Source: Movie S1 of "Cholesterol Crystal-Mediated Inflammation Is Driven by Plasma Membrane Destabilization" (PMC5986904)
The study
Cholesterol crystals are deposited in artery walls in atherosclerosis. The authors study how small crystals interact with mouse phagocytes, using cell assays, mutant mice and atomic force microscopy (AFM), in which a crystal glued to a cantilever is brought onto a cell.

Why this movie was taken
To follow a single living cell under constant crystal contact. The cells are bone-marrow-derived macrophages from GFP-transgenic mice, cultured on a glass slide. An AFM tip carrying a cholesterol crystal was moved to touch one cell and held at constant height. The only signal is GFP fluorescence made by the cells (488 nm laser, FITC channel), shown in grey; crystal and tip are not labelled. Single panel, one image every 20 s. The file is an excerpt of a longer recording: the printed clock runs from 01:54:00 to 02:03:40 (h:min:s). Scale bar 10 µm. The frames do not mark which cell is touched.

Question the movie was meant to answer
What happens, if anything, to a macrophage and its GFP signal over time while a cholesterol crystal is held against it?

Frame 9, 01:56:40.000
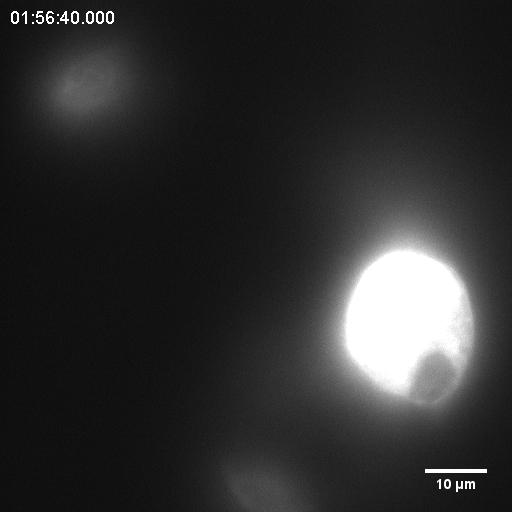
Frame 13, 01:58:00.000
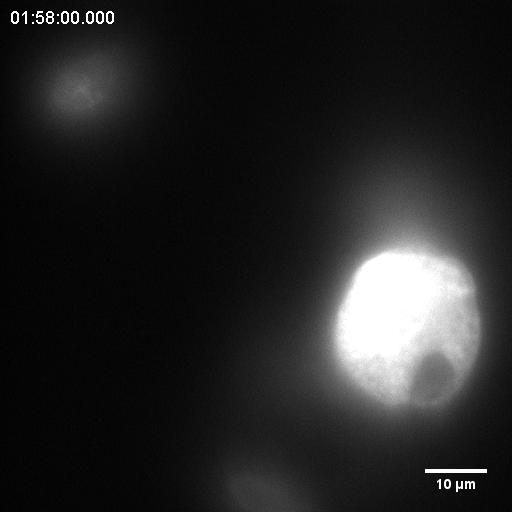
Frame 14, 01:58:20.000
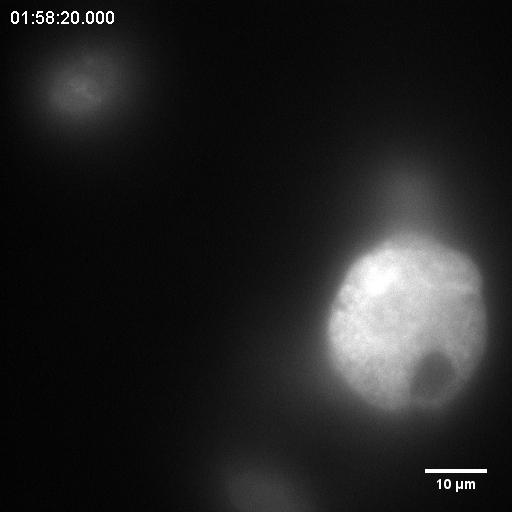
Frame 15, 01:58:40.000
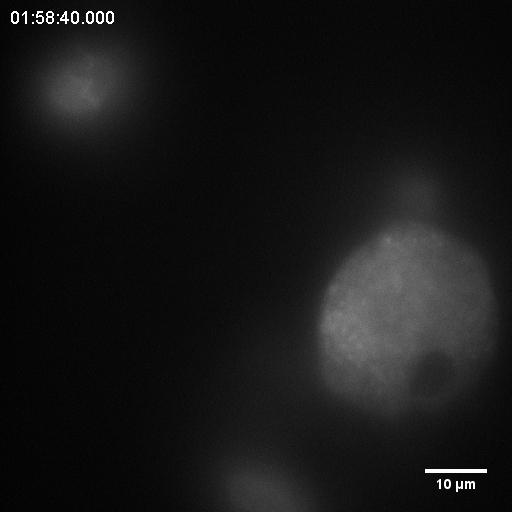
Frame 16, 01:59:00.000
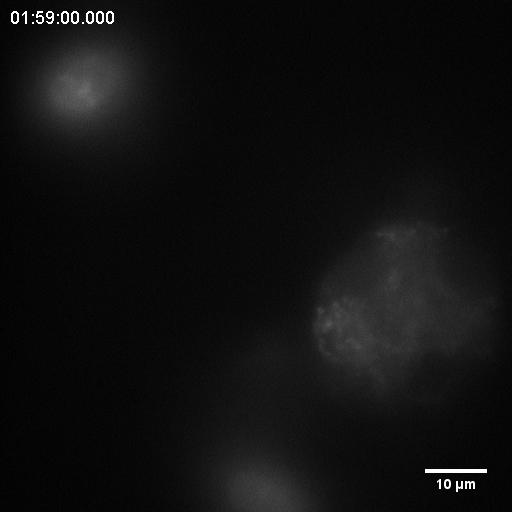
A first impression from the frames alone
All-or-none lysis: one macrophage empties its GFP in about a minute, nearly two hours into the recording. Seen: the cell goes from largely saturated to a faint grainy ghost between 01:58:00 and 01:59:00. The medium brightens briefly and both neighbours keep their signal. Established: soluble GFP leaves only if the plasma membrane becomes permeable to protein. Inference: damage, or a death programme, builds up silently and then crosses a threshold. Bleaching or a slow constant leak would not give this time course. A crystal cause is plausible, but contact is not visible here.

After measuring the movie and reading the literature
Crystal-touched macrophage widens, then empties within a minute
One macrophage, nearly two hours after a cholesterol crystal was pressed on it, widened for about two minutes and then lost almost all its soluble fluorescent protein in about a minute, an event the authors themselves show and call an "explosion".

First the limits. This is one cell. No control cell with a bare tip or another crystal exists, the tip is invisible, the cell is saturated, and the file begins at 01:54. Cause, mechanism and the preceding two hours are therefore untested here.

The event itself is real. The macrophage is saturated until 01:57:40 and a ghost by 01:59:00; its central patch falls from at least 228 to 39 in 80 s. The medium brightens from about 5.5 to 7.2 and recovers. Both neighbours persist, and the measurable one holds brightness, sharpness and position. Bleaching, defocus and display change are excluded; repeated frames lie elsewhere. GFP left because the membrane opened to protein.

"Silently" is not supported. With black level and clipping equalised, the outline grows from about 380 to 456 um2 before the loss, peaks at 532 and falls to about 410. Extra brightness under saturation explains about a quarter of the early gain. Growth is mainly to the left and bottom, so swelling and spreading remain open. The neighbour's apparent area changes too, in the opposite direction.

In the other movies a crystal-touched vesicle empties (1 of 1), while empty-tip, bead and silica vesicles do not (0 of 3). This favours the crystal, with a caution: a faint distant object in the crystal movie fades and disappears in the same interval. If it is an optical ghost, the vesicle was already dimming behind saturation. Moreover, silica kills macrophages at least as often as cholesterol crystals do in Figure 1G, so a surviving silica vesicle says little about cells.

The source paper reports this finding directly, with the words "suddenly lost" and "explosive", citing this movie, and shows the cell with an arrow and times since contact in Figure 4I. The segment was chosen around the event. Figure 4J shows mixed vesicle behaviour, including smooth declines. The authors argue for cholesterol extraction without signalling; knockouts and knockdowns in Figures 2 and 3 support independence from several death pathways, though cytochalasin B strongly reduces crystal-induced death.

Outside the source, pyroptotic macrophages swell by up to 50%, rupture suddenly and contract: the same sequence from another trigger. What remains new is a brief widening before crystal-associated lysis in one saturated cell. I commit to rupture of this cell (about 93%), the crystal as its cause (about 65%), and a low score.

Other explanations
1. Bleaching, focus or display artefact: under 2%. Neighbour signal, sharpness and position hold; medium brightens.
2. Mechanical damage by the held tip or operator action: about 20%. Black level changes 40 s before onset, possibly a lighting change; no jump of the neighbour. 0 of 3 crystal-free tips burst a vesicle, but no cell was tested so.
3. Active lytic death (pyroptosis, necroptosis, NINJ1 rupture) contributing: about 25%. Sequence matches pyroptosis. Against: population PI staining is unchanged without NLRP3, caspase-1/11, GSDMD, MLKL or RIP3/CASP8 (Figures 2B, 3A-C). For an active cell contribution: cytochalasin B strongly cuts crystal-induced death (Figure 3H). NINJ1 not tested in what I read.
4. Phototoxic or spontaneous death: about 10%. 2 of 2 neighbours survive; too few to exclude it.
5. Slow leak before the excerpt: not excluded by the file (starts at 01:54, saturated). The paper's text says the signal was steady. These rivals overlap and need not sum to 100%.

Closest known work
PMC5986904 (source, opened, passages and all four figures): same cell, same event, same conclusion of sudden rupture. Not described there in what I read: about two minutes of widening, and the decay constant.
PMC6294780 (opened, passages), nearest outside paper: in pyroptotic macrophages volume rises up to 50% from about 13 min before rupture, contracts after lysis, and permeability to intracellular proteins is sudden. Same sequence; trigger differs, and here only projected area in one cell.
PMC10611922 (opened, one passage): pyroptotic corpses lose cytosolic marker and retain organelles; like the grainy ghost, other trigger.
PMC10987646, PMC9754625 (abstracts only): NINJ1 in lytic death, no cholesterol crystals.
PMC5796913 (abstract only): review of crystal recognition and macrophage death.
Left as new: only the widening before lysis under crystal contact, 1 cell.

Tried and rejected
Duplicate frames as the cause: outside the event in S1; in S2, f10 repeats f9, so that loss is bracketed only to 60 s, and it finishes over the next frame (87 then 48). Black-level drop as cause of loss or widening: corrected; widening starts before it. Brightness under saturation as cause of widening: explains about +5% only. S4 late drop: all objects at f62 together, a focus or exposure change. Lobe above the cell as a local rupture site: rejected, since the cantilever could reflect light there.
Against my reading and unresolved: in S2 a second, faint object at far left fades from 20 to 9 and vanishes in the same interval as the touched vesicle's loss (seen). It may be an optical ghost of the touched vesicle, in which case that vesicle was already dimming while clipped, or an untouched vesicle lost at the same time. Either weakens S2 as a clean all-or-none, contact-only control. S3 and S4 touched vesicles also fade by about 19% over 2 h, S5 by 1%.

